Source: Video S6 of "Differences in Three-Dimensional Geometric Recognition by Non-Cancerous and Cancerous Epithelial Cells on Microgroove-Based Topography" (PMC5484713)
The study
The authors culture human non-cancerous and cancerous epithelial cell lines on fibronectin-coated PDMS with microgrooves (100 µm wide, 40 µm high), film them by time-lapse microscopy, and measure speed and persistence on flat surfaces and at the groove corners.

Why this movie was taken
It belongs to a comparison of wild-type MCF-10A breast epithelial cells, genetic variants of that line and breast tumour lines on the same grooves. The cells here are MCF-10A APC-/-, in which the tumour suppressor gene APC is knocked out. Bright-field, single panel, 10x objective, no fluorescent marker. The dark, nearly horizontal line is probably a groove wall, but it is not labelled. Cells were seeded for 2 h, washed and given fresh medium for 4 h before imaging at 37 °C. One image every 5 min; the supplement states 200 frames over 1000 min, but this file has 182 frames, so the exact span is unsure. No clock or scale bar is printed.

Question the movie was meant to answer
How do APC-/- cells move and what shapes do they take on the flat surface and where they meet a groove wall?

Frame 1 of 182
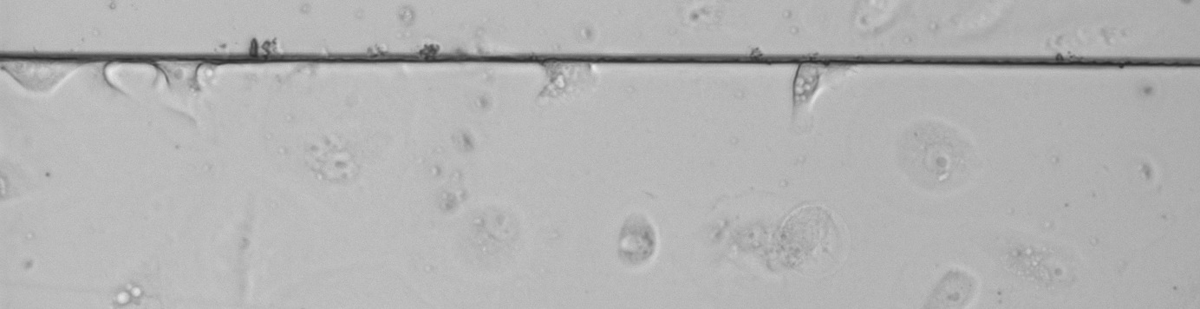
These APC-/- breast epithelial cells have attached to the fibronectin-coated PDMS and are mostly spread singly, so each is free to crawl. Epithelial cells grip fibronectin through integrins, push out an actin-driven lamellipodium, and pull the rear forward by myosin contraction. In other work, APC helps degrade β-catenin and also binds microtubule ends and Rac/Cdc42 regulators at the leading edge. Its loss could therefore weaken the ability to hold one front, and the movie can show how these cells move, though not the effect of the knockout without wild-type cells beside it.

On the flat surface, several cells are broad, thin discs with granular centres and a faint rim all round, which suggests spreading without a dominant front; one compact, high-contrast cell is less spread. Cells touching the probable groove wall look different: one is narrow and tapers away from it, and others have smooth concave edges between attachment points, as expected when contractile actin pulls a free edge taut between adhesions. The corner probably lets a cell adhere to two surfaces at once, bending its cytoskeleton and restricting where it can protrude. A single frame cannot say which cells are migrating, or whether those at the wall arrived by crawling or settled there at seeding.

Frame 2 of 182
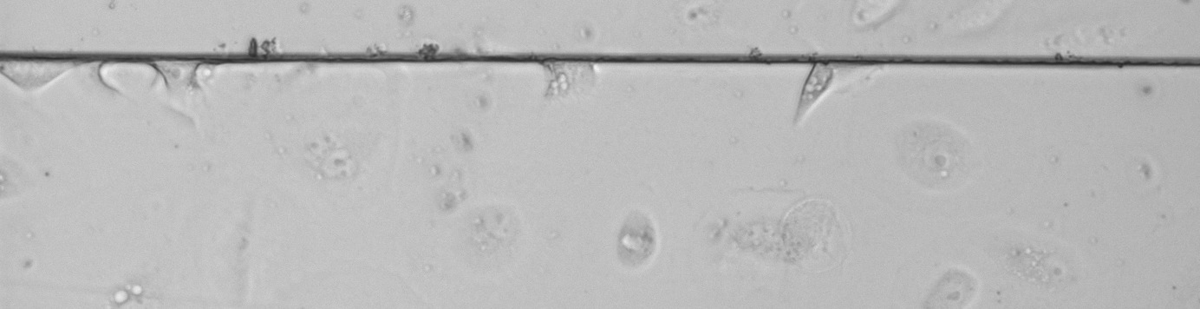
The narrow cell at the wall has polarised along the corner and begun to crawl. In one 5 min interval its thin lamella has advanced along the wall, probably driven by actin polymerisation, and the wall-side part of the body has followed. Its far tip has hardly moved, so the body now leans and the blunt end has been drawn into a sharp, straight-edged tail. That suggests an adhesion to the floor is still holding at the rear while contractile actomyosin pulls the body toward the front. The faint sheet around the tip in the first frame is no longer visible, so the cell has probably withdrawn its protrusion onto the floor as the one along the wall grew.

The disc-shaped cells away from the wall stay nearly in place, although one in the touching pair has altered its thin margin. They are therefore active at the edge without net travel so far. One interval cannot show whether the wall cell's direction will persist.

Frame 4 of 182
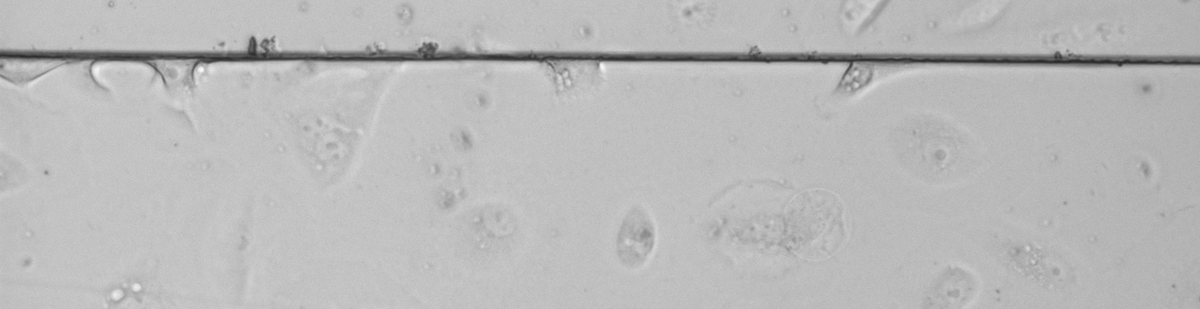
The narrow wall cell has completed a crawling step: its rear adhesion let go and the body advanced along the corner. The sharp tail was gone within the first 5 min, leaving a compact body, as expected when myosin tension outlasts a weakening adhesion. Over the next 5 min the body moved on in the same direction and the lamella lengthened along the wall. It has not fully committed to the corner, though: a faint film, probably a thin lamellipodium, now spreads onto the floor behind it, so a second protrusion may be competing with the front.

A broad floor cell now shows that its thin sheet reaches the wall. Its centre has shifted slightly wallward while its far side narrowed to a point with a taut edge, suggesting contraction toward wall adhesions. This corrects my earlier reading that floor cells merely flickered in place. The touching pair has spread a wider, curved lamella, still without clear travel.

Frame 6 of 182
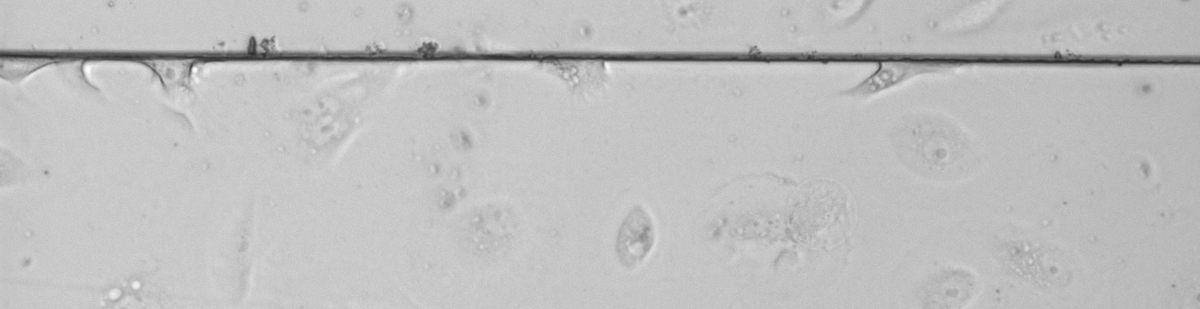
The wall cell has settled its competing fronts in favour of the corner and begun a second crawling step. The thin film on the floor behind it is gone, and a tapered tail now runs back from the body toward that spot, so the film probably collapsed while some of its adhesions held. The body has advanced in both 5 min intervals while the tail tip lagged, moving forward only in the second. The rear edge at the wall moves ahead of this tail and is bowed inward, as expected of a contractile edge strung between wall and floor adhesions. The cell therefore seems to repeat a pull-and-release cycle in one direction.

The broad floor cell is now clearly translocating: its granular centre moves wallward and its taut, pointed rear follows, consistent with traction on adhesions near the wall. The touching pair still only ruffles, its margin becoming irregular without net travel, so strong edge activity alone does not produce migration here.

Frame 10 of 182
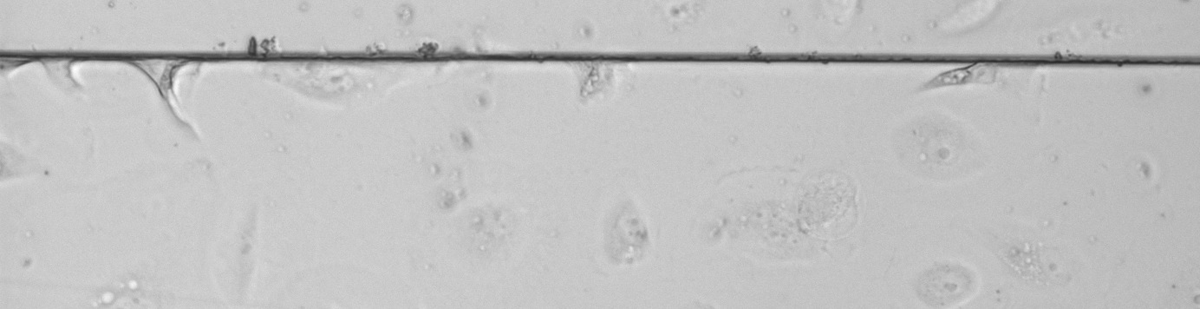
The broad floor cell has reached the wall and changed from crossing the floor to lying along the corner. Its pointed rear held for about 10 min while the front widened against the wall, then withdrew, leaving a long, low cell with a smoothly curved floor edge. Rear adhesions probably failed while those at the wall held, so the cell's traction was redirected along the corner. This shows that at least one cell got there by crawling.

The narrow wall cell advances in the same direction in every interval, with its tail now following closely. That corrects my pull-and-release reading: its rear adhesions turn over fast enough for nearly continuous gliding, even as the thin front fans onto the floor and shortens again.

Farther along the wall, a ruffled cell has retracted one side and narrowed. In the touching pair, a large clear compartment appeared and vanished within about 10 min, possibly a macropinosome from ruffling or a bleb, still without net travel. The compact floor cell is flattening.

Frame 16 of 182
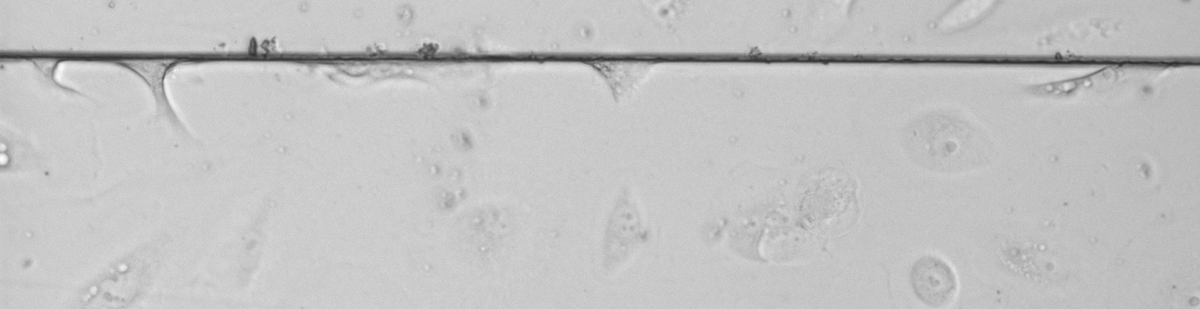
The narrow wall cell keeps gliding in one direction along the corner, with front and rear moving together. Its body advances in every interval, behind a faint sheet on the floor whose edge also moves ahead until it becomes too thin to follow. The earlier "shortening" of this front may therefore partly have been lost contrast. A taut edge links the body to the wall and slides forward, so its wall adhesions must keep turning over. The clear vacuoles travelling inside may be macropinosomes.

The cell that came from the floor draws its floor margin in and shifts along the corner the same way, now thinner. The ruffled wall cell broadens along the wall into a triangle, probably balancing tension between wall and floor adhesions.

On the floor, the compact cell tapers as it flattens, while an oval cell rounds up, perhaps entering mitosis or simply contracting. The touching pair forms another clear compartment, again without travel.

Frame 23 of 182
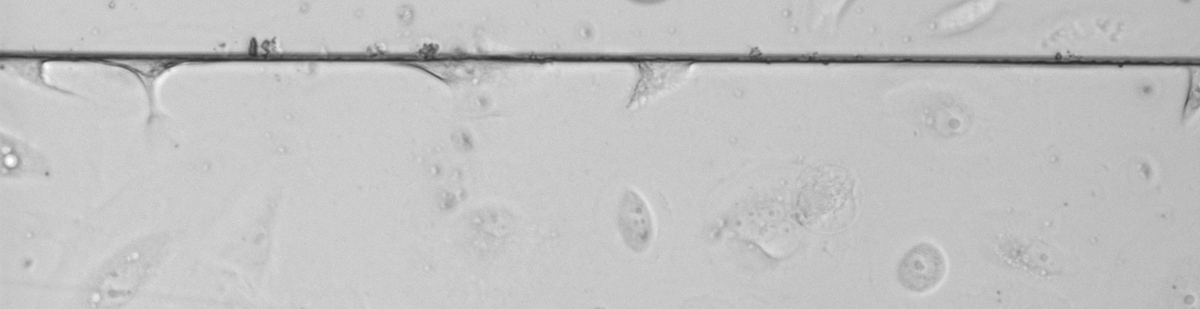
The narrow wall cell stayed polarised along the corner until it reached the edge of the field, but its rear moved unevenly. The wall contact of its taut edge advanced steadily and paused only in the last interval. The tail crept at first, then came forward quickly and swung from nearly parallel to the wall to almost perpendicular, probably because rear adhesions failed under tension. My "front and rear together" reading was therefore too smooth.

The cell that came from the floor now resembles it: a taut rear edge runs from wall to floor behind a body advancing the same way. The ruffled triangular cell also shifts in that direction, so it is translocating. The two cells at the opposite end extend the other way, one shortening its floor tail, which argues against a common drift or cue.

On the floor, the tapered cell retracts its points into a smooth oval, so its flattening was reversible. The rounded cell has not divided, leaving mitosis unproven. The touching pair's clear compartment closes and fades, still without travel.

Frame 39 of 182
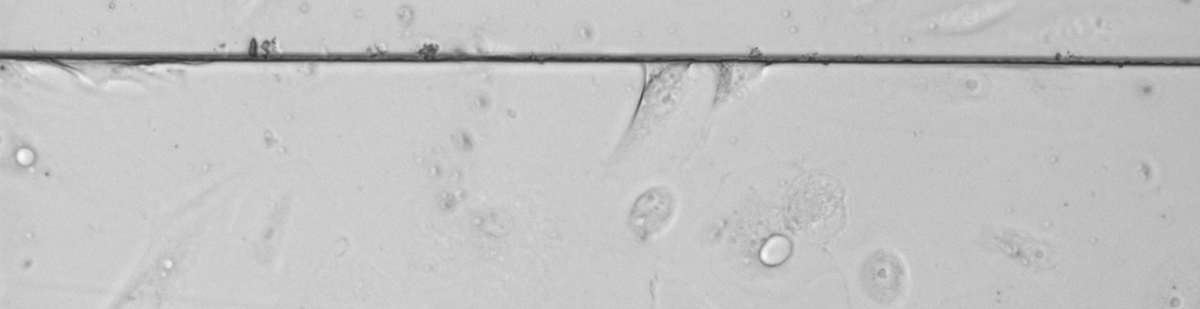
The cell that came from the floor has sped up and caught up with the triangular cell ahead. Both glide the same way, but the follower covers over twice the leader's distance. It has also regained a long floor tail and a broad body, so lying low along the corner was temporary. A taut rear edge again links wall to floor, probably bearing actomyosin tension. The gap is now small, yet neither cell turns back; possible contact between their thin margins is too faint to confirm.

A second floor cell, farther along in the direction these two are heading, has moved to the wall: within about 45 min its clear nucleus came close to the corner and it then spread thinly along it, almost stopping. The corner has probably captured it as it did the follower. At the opposite end, a cell's floor tail thins, beads at its tip and withdraws over about 25 min, leaving it low along the wall, as expected once its last floor adhesion fails.

The rounded floor cell re-spreads without dividing, so mitosis now looks unlikely. The touching pair forms a large irregular clear compartment that rounds up and persists for about an hour, unlike the earlier transient ones. This suggests a stable vacuole or macropinosome, although a bleb remains possible.

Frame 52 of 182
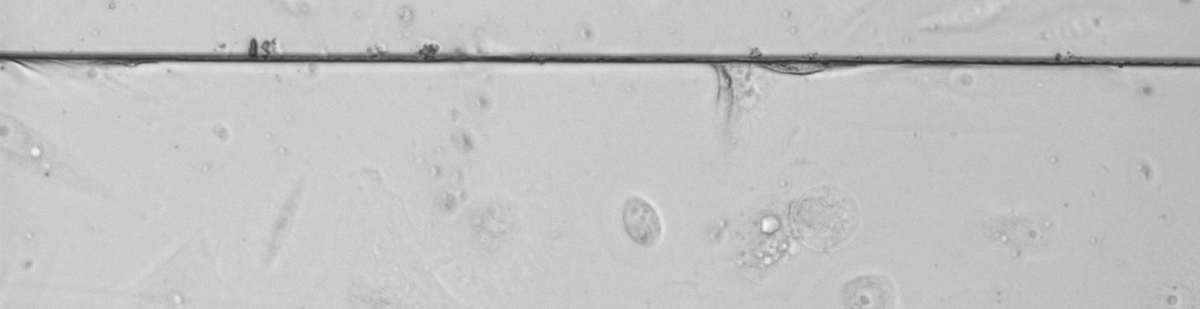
The leading wall cell has lost its last hold on the floor and collapsed onto the corner, just as the follower closes up behind it. The leader's floor point lasted through most of the hour, then disappeared within about 10 min, leaving a long, low body with a sharply defined, curved free edge. As in the earlier tail losses, floor adhesions probably failed while wall adhesions held. The follower keeps its floor tail, but the tail swings forward first and slows while the wall contact catches up, so its two rear anchors release out of step. The gap at the wall nearly closes without either cell reversing, though contact remains unproven.

In the touching pair, the large compartment collapses within 10 min, leaving a smaller one among many bright vesicles. This weakens my "stable vacuole" reading; fragmentation of an internal vacuole fits better than a bleb.

The oval floor cell recompacts and turns its long axis without dividing, while the cell with the clear nucleus creeps away from the wall.

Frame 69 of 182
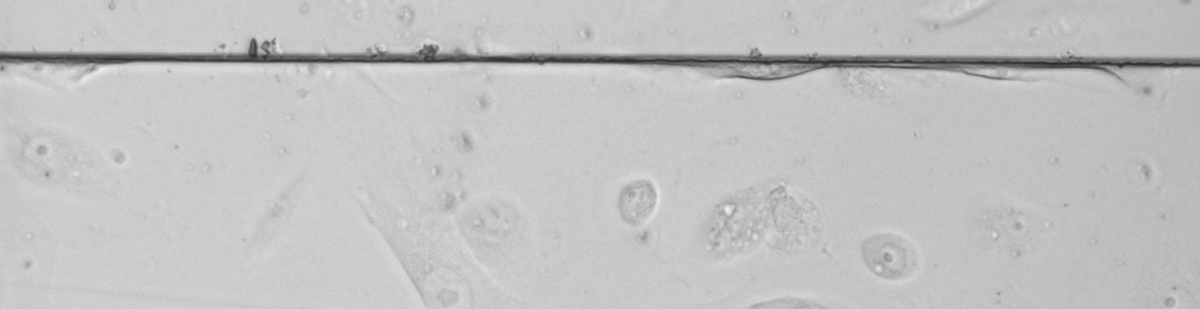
The follower has stopped gliding and rearranged itself at the wall, ending its long directed run with little net advance. First it flattened, its pointed floor tail giving way to a thin, lobed rear; then its floor holds gave way and its body drew onto the corner as a long, low strip with a sharp free edge. The leader first contracted into a compact knot and pulled ahead, then flattened and stalled close behind a third cell, the one that had crossed from the floor and now lies thinly along the corner. A sharp margin formed between leader and follower. The two gliders are therefore queued behind a cell that hardly moves, so contact inhibition may have halted both, though simple loss of polarity fits too.

Correcting my "no travel" reading, the touching pair shifts together after a long delay, mostly in the last 15 min, as the disc-shaped cell's outer margin withdraws. Their bright compartments shrink or disappear.

On the floor, a large thin cell pulls one side into a straight, taut edge, and a cell with a clear nucleus compacts while moving wallward. The oval cell rounds up but still has not divided.

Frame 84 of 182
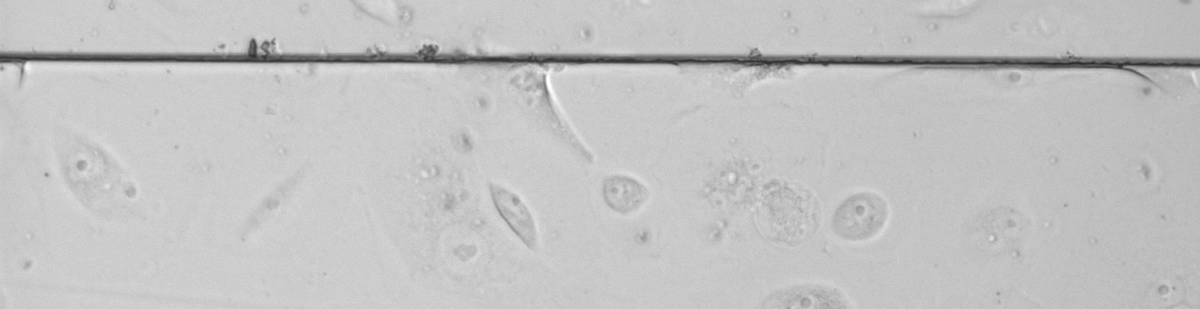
Both stalled wall cells have reversed: they now glide back along the corner, away from the third cell they had been queued behind and opposite to their earlier run. The former follower, the cell with the sharp free edge, leads. It first drew out a floor point on its new rear. Its long trailing edge then shortened and swung away from the wall within about 15 min, probably as rear wall adhesions failed. Its wall contact has advanced since, while a lengthening floor tail lagged and swung forward only at the end, again showing rear anchors releasing out of step. The former leader rounded up a short rear edge and followed less than half as far, then flattened. Retreat from a blocked route fits contact inhibition, in which a cell builds a new front away from the contact. However, the former leader retreats toward its neighbour, which argues against simple mutual repulsion, and spontaneous repolarisation is not excluded.

On the floor, the large thin cell loses its taut edge as its nucleus shifts wallward, probably after a rear release. The cell beside it contracts into a spindle. The oval cell becomes pointed, with its nucleoli still visible, so mitosis is unlikely. The touching pair flattens.

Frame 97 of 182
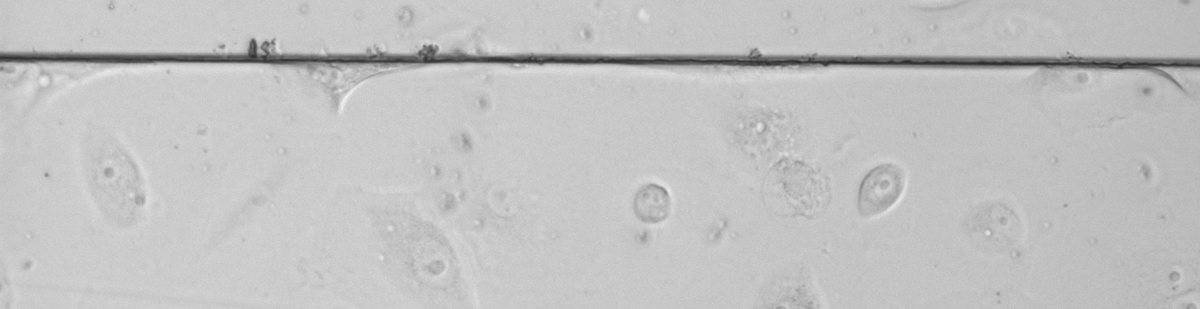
The leading wall cell has kept one polarity for about an hour, gliding steadily along the corner while its rear is repeatedly rebuilt. Its long floor tail first shortened and then withdrew, leaving the cell low against the wall. Within about 10 min a new floor point formed behind the advancing body, with a taut edge stretching back along the wall. Adhesions probably form and fail at the rear without disturbing the front, whereas the neighbour flattened and stalled again.

Direction is not shared along this wall. At the opposite end, a cell moves the other way, its floor tail lengthening and then disappearing within 10 min; another cell enters from the field edge, now facing the glider.

On the floor, the spindle abruptly flattened into a faint film. The large thin cell then tapered as its nucleus moved away from the wall, so its wallward shift did not persist. The touching pair travels wallward. The small pointed cell became teardrop-shaped, then rounded sharply; mitosis is possible but unproven.

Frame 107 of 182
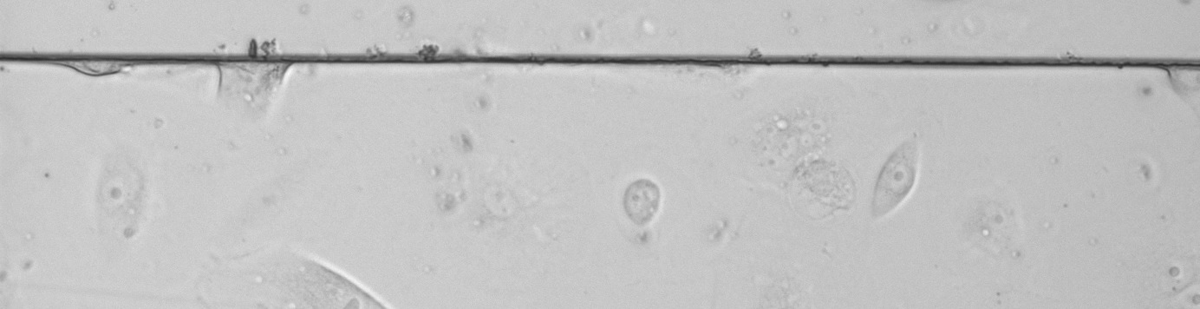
The leading wall cell has met the oncoming cell, and its steady glide along the corner has nearly stopped. For the first 15 min its tail advanced quickly. Then, about 25 min in, a sharp, steep edge appeared at its front where the two thin margins converged, and that edge has hardly advanced since. The rear kept coming: its long trailing edge along the wall released in the last 10 min, squeezing the cell into a short body between two steep edges. The oncoming cell lost its floor hold as the fronts met and also slowed, lying low along the wall. Contact inhibition, with Rac-driven protrusion suppressed on touch, is a likely cause, and better supported than for the earlier follower, though neither cell has reversed.

At the opposite end, a cell glides the other way to the field edge. On the floor, the large thin cell moves away from the wall; its corner anchor gives way within 5 min, merging two taut edges into one arc. The rounded cell reshapes without dividing, so mitosis is now unlikely. The pointed cell stretches into a spindle.

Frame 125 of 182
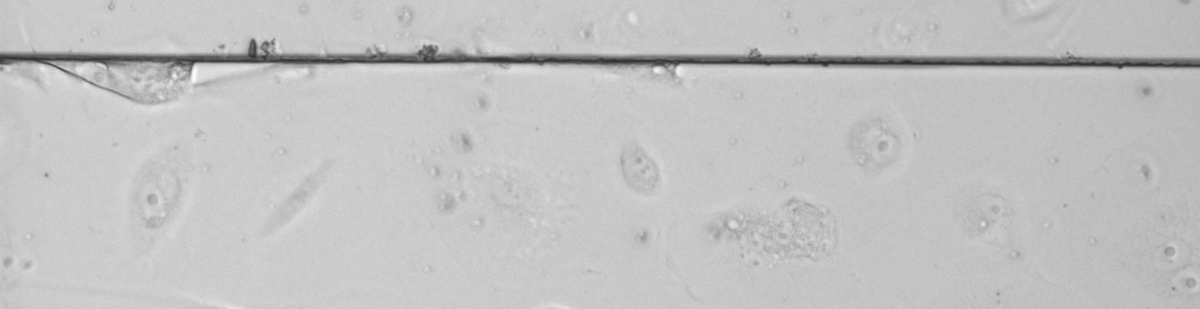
The meeting at the corner has led to overlap, not repulsion: neither the glider nor the oncoming cell has turned back, and neither has got past the other. For about 45 min the glider edged forward while its steep front slanted. Within the next 15 min its floor hold was lost and it collapsed onto the wall, overlapping the oncoming cell, whose margin spread on the floor side. The oncoming cell's nucleus nevertheless stayed ahead of the glider, so only the thin margins have crossed. One thick body, probably the glider, now has a steep rear and a long taut edge ahead; a thin film behind it is probably the other cell's margin. Contact has slowed the glider without making it retreat, so any contact inhibition is incomplete.

The touching pair reverses its wallward travel. Its two bodies overlap in one dense, granular mass about an hour in, then a rounded lobe becomes distinguishable again, so this looks like stacking more than fusion. The rounded floor cell re-spreads undivided, making contraction likelier than mitosis. Nearby, one spindle spreads into a disc while a filmy cell narrows into a spindle, showing reversible shifts between spreading and contraction.

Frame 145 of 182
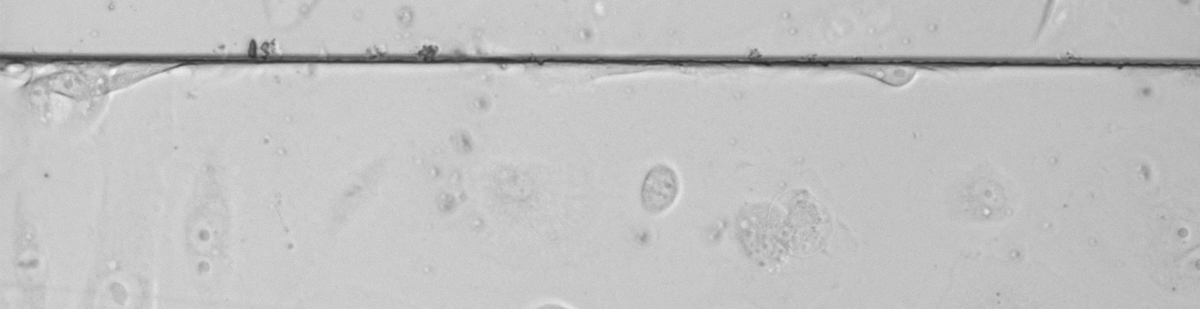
A floor cell has been captured by the corner: the disc with a clear nucleus compacted, polarised into an oval pointing at the wall, reached it after about 85 min, then drew out a long taper along it. Adhesion to the wall probably gave it a new axis, as for the earlier floor cells.

At the meeting site, the probable glider kept its direction at first, pressing the overlapped cell toward the field edge. Its rear wall contact advanced for about 50 min while the floor end lagged, slanting the edge. Folds radiated through the thin film behind, suggesting contractile strain in the overlapped cell. The advance then stopped. A strand trailing along the wall snapped back into a dark bead within 5 min, probably as a long-held wall adhesion failed under tension. The bodies are now entangled, and one trails a taut edge along the wall. Neither has clearly left.

The touching pair keeps two lobes with a cleft, making overlap likelier than fusion. The small pointed floor cell rounds sharply, then becomes oval without dividing. The spindle flattens to a faint film, and the disc near it elongates while moving away from the wall.

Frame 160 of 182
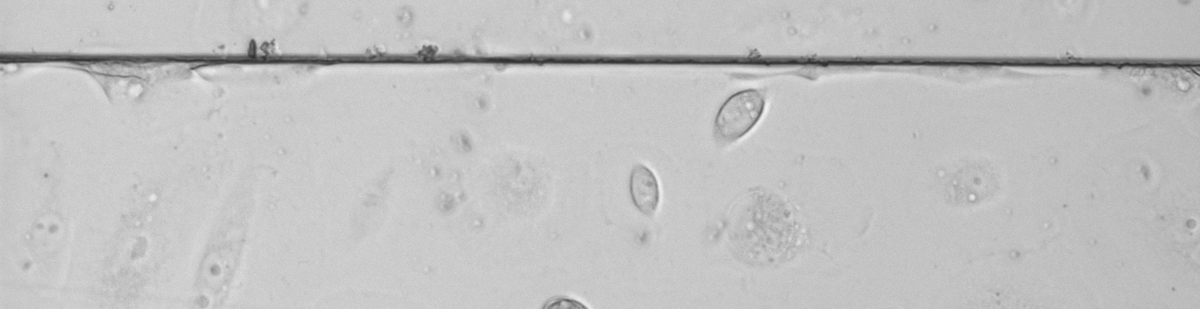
A cell is leaving the corner. About 25 min in, a body with a sharp edge bulged from the wall, probably the cell that had lain low there, though it may have come over the wall. It spread a lobed, granular film onto the floor for about 35 min, with a thin process still reaching sideways. Within the last 15 min that film drew in to a smooth, sharply bounded oval just off the wall. Cortical contraction with loss of adhesions probably detached it, either as an ordinary release or as the start of mitotic rounding; the shape alone cannot tell. The cell captured beside it instead flattened along the corner.

The entangled pair first shared a low, taut contour, as expected when tension outlasts floor adhesions, then moved away from the field edge with a new floor point. That reverses the glider's earlier direction, but the cells are still overlapped, so neither has escaped the encounter.

On the floor, a large thin cell advances wallward behind a broad, curved lamella. The touching pair loses its cleft within 15 min and becomes one granular mass; stacking or fusion remains unresolved. The small oval narrows without dividing.

